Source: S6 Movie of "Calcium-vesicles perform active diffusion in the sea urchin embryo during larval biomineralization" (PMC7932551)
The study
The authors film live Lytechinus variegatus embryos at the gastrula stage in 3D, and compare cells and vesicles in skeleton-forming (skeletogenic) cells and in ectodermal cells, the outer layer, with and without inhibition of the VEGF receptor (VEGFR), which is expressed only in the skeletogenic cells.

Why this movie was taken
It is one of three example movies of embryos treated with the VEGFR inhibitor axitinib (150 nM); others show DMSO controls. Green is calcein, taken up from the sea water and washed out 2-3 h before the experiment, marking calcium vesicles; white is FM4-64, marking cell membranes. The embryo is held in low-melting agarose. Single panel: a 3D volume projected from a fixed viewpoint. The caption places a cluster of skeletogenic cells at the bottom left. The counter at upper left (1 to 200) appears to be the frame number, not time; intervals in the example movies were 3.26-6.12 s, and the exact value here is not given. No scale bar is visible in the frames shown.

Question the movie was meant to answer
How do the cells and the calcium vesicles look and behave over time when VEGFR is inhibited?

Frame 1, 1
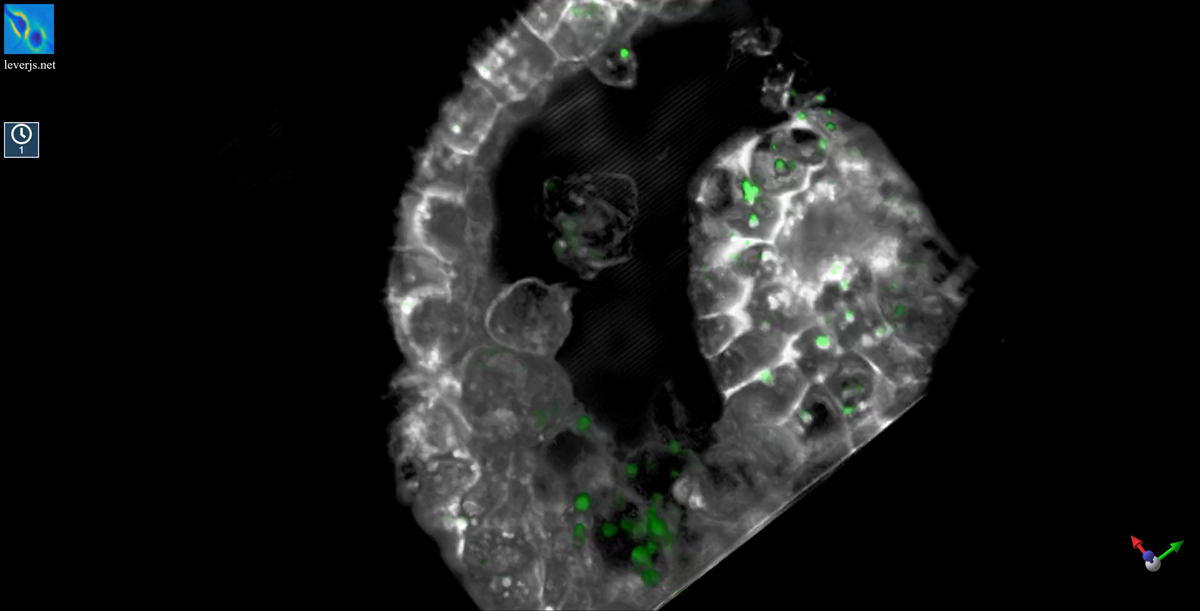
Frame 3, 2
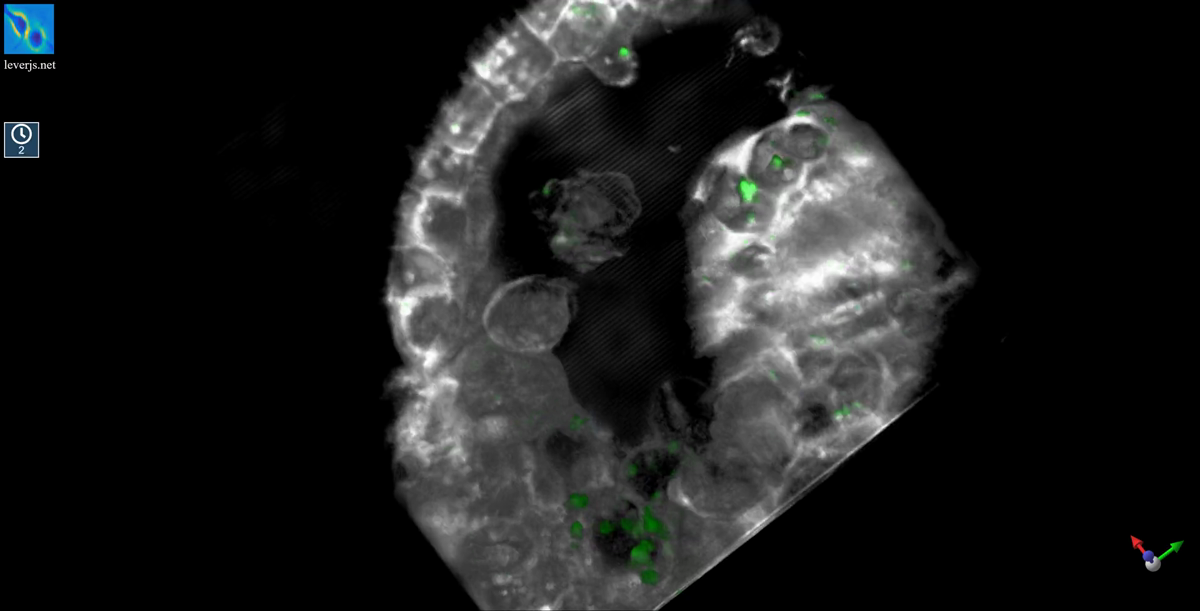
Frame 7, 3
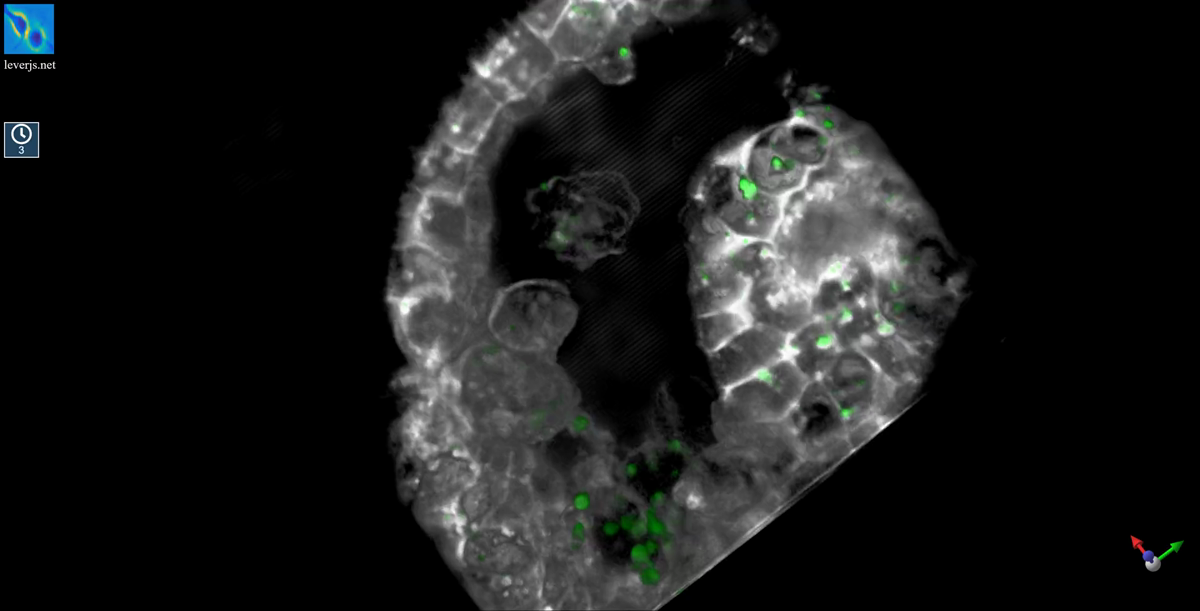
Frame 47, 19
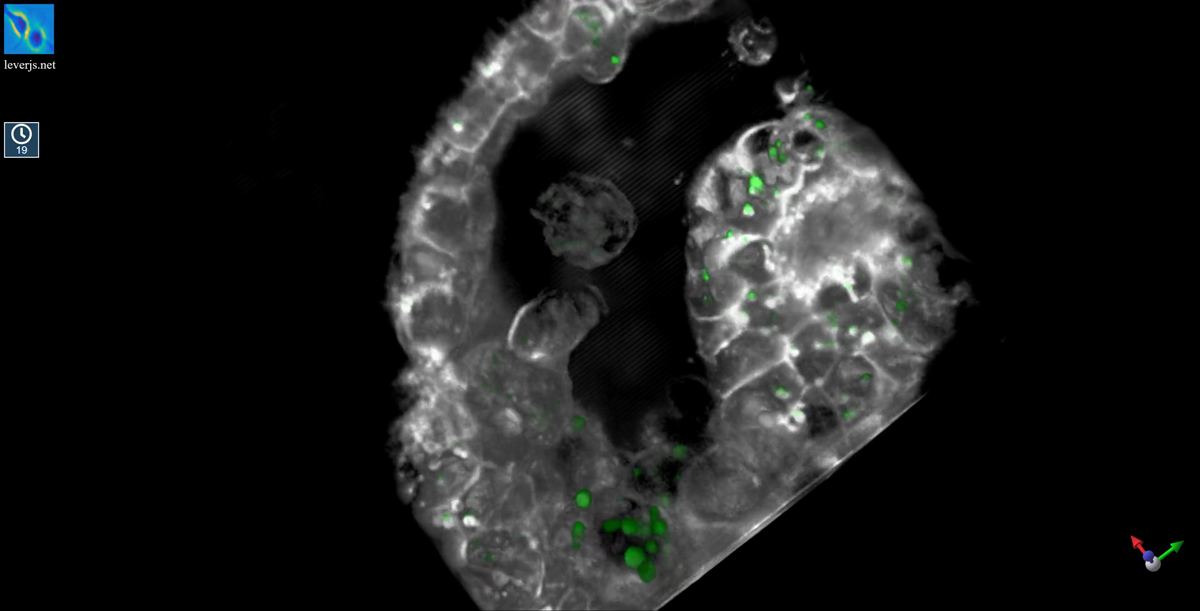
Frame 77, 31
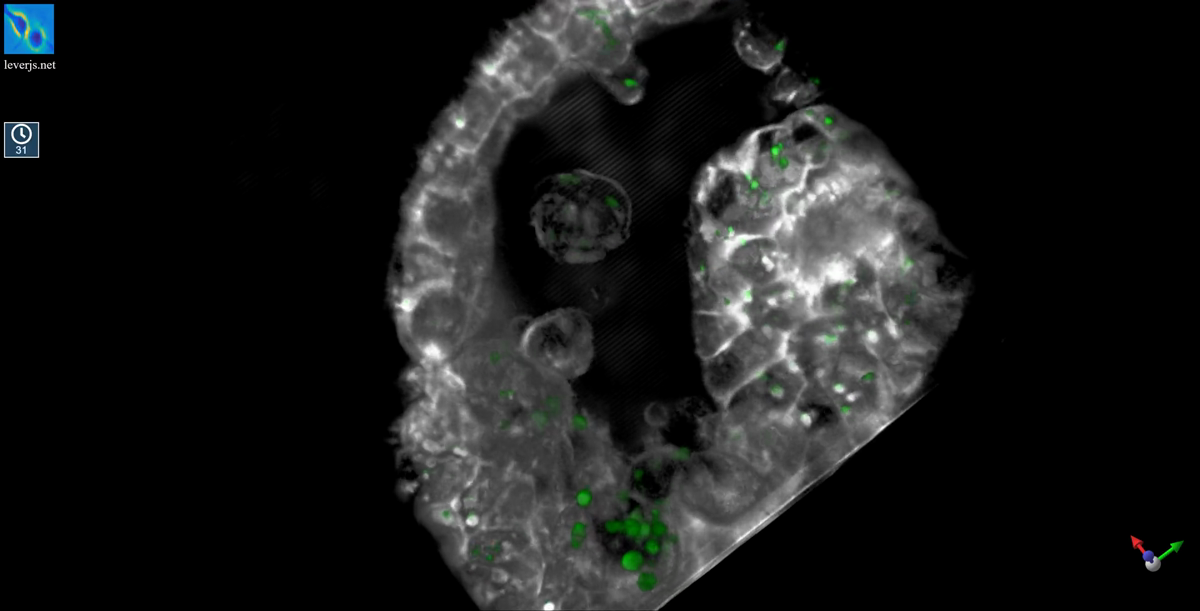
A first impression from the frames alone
One oval body packed with large calcein vesicles that lack FM4-64 rims, possibly a distinct cell type. Seen: large round calcein vesicles stay grouped in a membrane-poor oval space. From about frame 421 a smooth membrane-lined arc bounds its gut-facing side, and faint diffuse calcein appears between the vesicles. The neighbouring pale cells instead hold small, scattered vesicles. Inference: this looks like one swollen cell or compartment rather than several ordinary skeletogenic cells. It could be a globule-bearing blastocoelar cell, a multinucleate fusion product or an overloaded skeletogenic cell with blocked delivery. If so, pooling its vesicles with skeletogenic ones would bias comparisons of vesicle size and motion. The background does not mention such a cell.

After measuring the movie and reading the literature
Oversized calcium vesicles packed together in one spot
In one sea urchin embryo filmed with the VEGF receptor blocked, a fixed group of about ten calcium-dye vesicles is about one and a half times as wide as those in nearby cells, and a second such embryo shows a similar packed group clearly inside one rounded body; what kind of cell holds them is untested.

What kind of cell this is, and whether the drug causes it, cannot be tested here: there is no lineage marker, nucleus, calcein-free embryo or raw volume, and only three movies per condition.

What is seen is a fixed group of about ten large calcein vesicles beside the skeletogenic cells of this VEGFR-inhibited embryo, present throughout. Their median projected diameter is 17.1 px, against 11.1 in neighbouring pale cells and about 7.6 in ectoderm and gut. With the Fig 2E scale bar this is about 2.1 um; the same scale gives about 0.4 um3 for ectodermal vesicles, near the paper's mean, though projection inflates sizes.

The claim of one oval body is weaker. Early frames show several dark pockets crossed by membrane lines, a smooth edge is clear only from about frames 365-385, and the green area doubles. At least two equally large vesicles lie outside. Missing membrane rims and low motion are not distinctive: other mesodermal vesicles also lack rims, and ectodermal vesicles move even less. Diffuse dye between vesicles cannot be separated from overlap in depth.

Of five other movies, one repeats it. S7, also inhibited, opens with a round body enclosed by a thin membrane, with 20-30 detected vesicles (12.5 px, against 8.4 in the adjacent cluster) and an interior darker than the blastocoel. Over about frames 60-110 its visible vesicles dwindle as a pale cell moves over or into the space; loss, covering and drift out of the volume cannot be told apart. S5, also inhibited, lacks it. None of three controls shows it in sampled frames, yet control skeletogenic regions contain blobs with p90 of 16.9-18.9 px, spicule and glow included.

I favour an overloaded cell of the skeletogenic cluster (about 45%). A non-skeletogenic mesoderm cell (25%) looks similarly dark inside, but in the controls such cells wander and carry small vesicles. Rendering alone (20%) explains the early pockets but not S7's enclosing membrane or the small vesicles of the equally exposed floating cell.

The paper shows the group in Fig 2E under the label SC, without comment, reports a modest mean rise in vesicle volume, and calls the contribution of non-skeletogenic cells minor. Its plotted volumes stop near 1.2-1.3, so bias from this body is possible but not shown. Figs 1 and 5-8, S2 and S3 Figs and the S1 Dataset were not opened. This is an extreme, uneven case of known vesicle enlargement, not evidence of a new cell type. Cell-by-cell re-segmentation of the raw volumes with 6a9 staining would decide.

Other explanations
(a) Non-skeletogenic mesoderm cell (blastocoelar or pigment-cell type), about 25%. For: low membrane signal and dark interior resemble cells the authors label NSM in S2 and the free cell in S4. Against: those cells hold small vesicles (medians 8.1 and 7.6 px) and wander, whereas the S6 oval is fixed. Not excluded, as no marker exists. 
(b) Rendering only, several ordinary cells opened at the front of the imaged volume, about 20%. For: early multi-pocket look; green area doubles; membrane surfaces cover vesicles in closed cells; overlap in depth and perspective inflate size. Against: the uncovered floating cell in the same movie shows only 8.3 px vesicles; S7 has a continuous enclosing membrane. 
(c) Dying or swollen, damaged cell, about 10%. For: the S7 body is large and clear and its visible vesicles dwindle; long exposure, agarose, drug. Against: S6 persists to the end without visible release of dye. 
(d) Extracellular pocket or autofluorescent globules: low. S7's dark interior argues against a pocket; autofluorescence is untested.

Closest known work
PMC7932551 (source, opened): same embryo, dye and drug; reports a mean rise in vesicle volume. What is left as new is only that, in S6 and S7, the largest vesicles are concentrated in one spot or body. PMC10994658 (passages opened): ROCK inhibition raises calcein pixel area without vesicle number at 1 day, read by its authors as possibly larger vesicles; different treatment, no packed single cell in the passages read. PMC6768484 (search abstract only, not opened): blastocoelar cells have skeletogenic potential; bears on identity only. Searches on calcein in blastocoelar or globular cells returned no such description; they cover open titles and abstracts only.

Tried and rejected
Exposure alone making vesicles look large: rejected as sole cause, since uncovered vesicles in the floating S6 cell and S2/S4 free cells are small. Missing membrane rim as sign of a special cell: rejected, shared by other mesodermal vesicles. Immobility as a sign: rejected, ectoderm vesicles step less and the S7 body moves like its neighbours. Size alone as a drug effect: rejected, control skeletogenic regions have p90 of 16.9-18.9 px (spicule and glow included). Absolute volumes: approximate only; S7 was not separately calibrated. Membrane signal of non-green pixels in the S6 oval box: uninformative, it includes neighbours. Within-blob membrane value for the S6 oval failed; a check used instead.

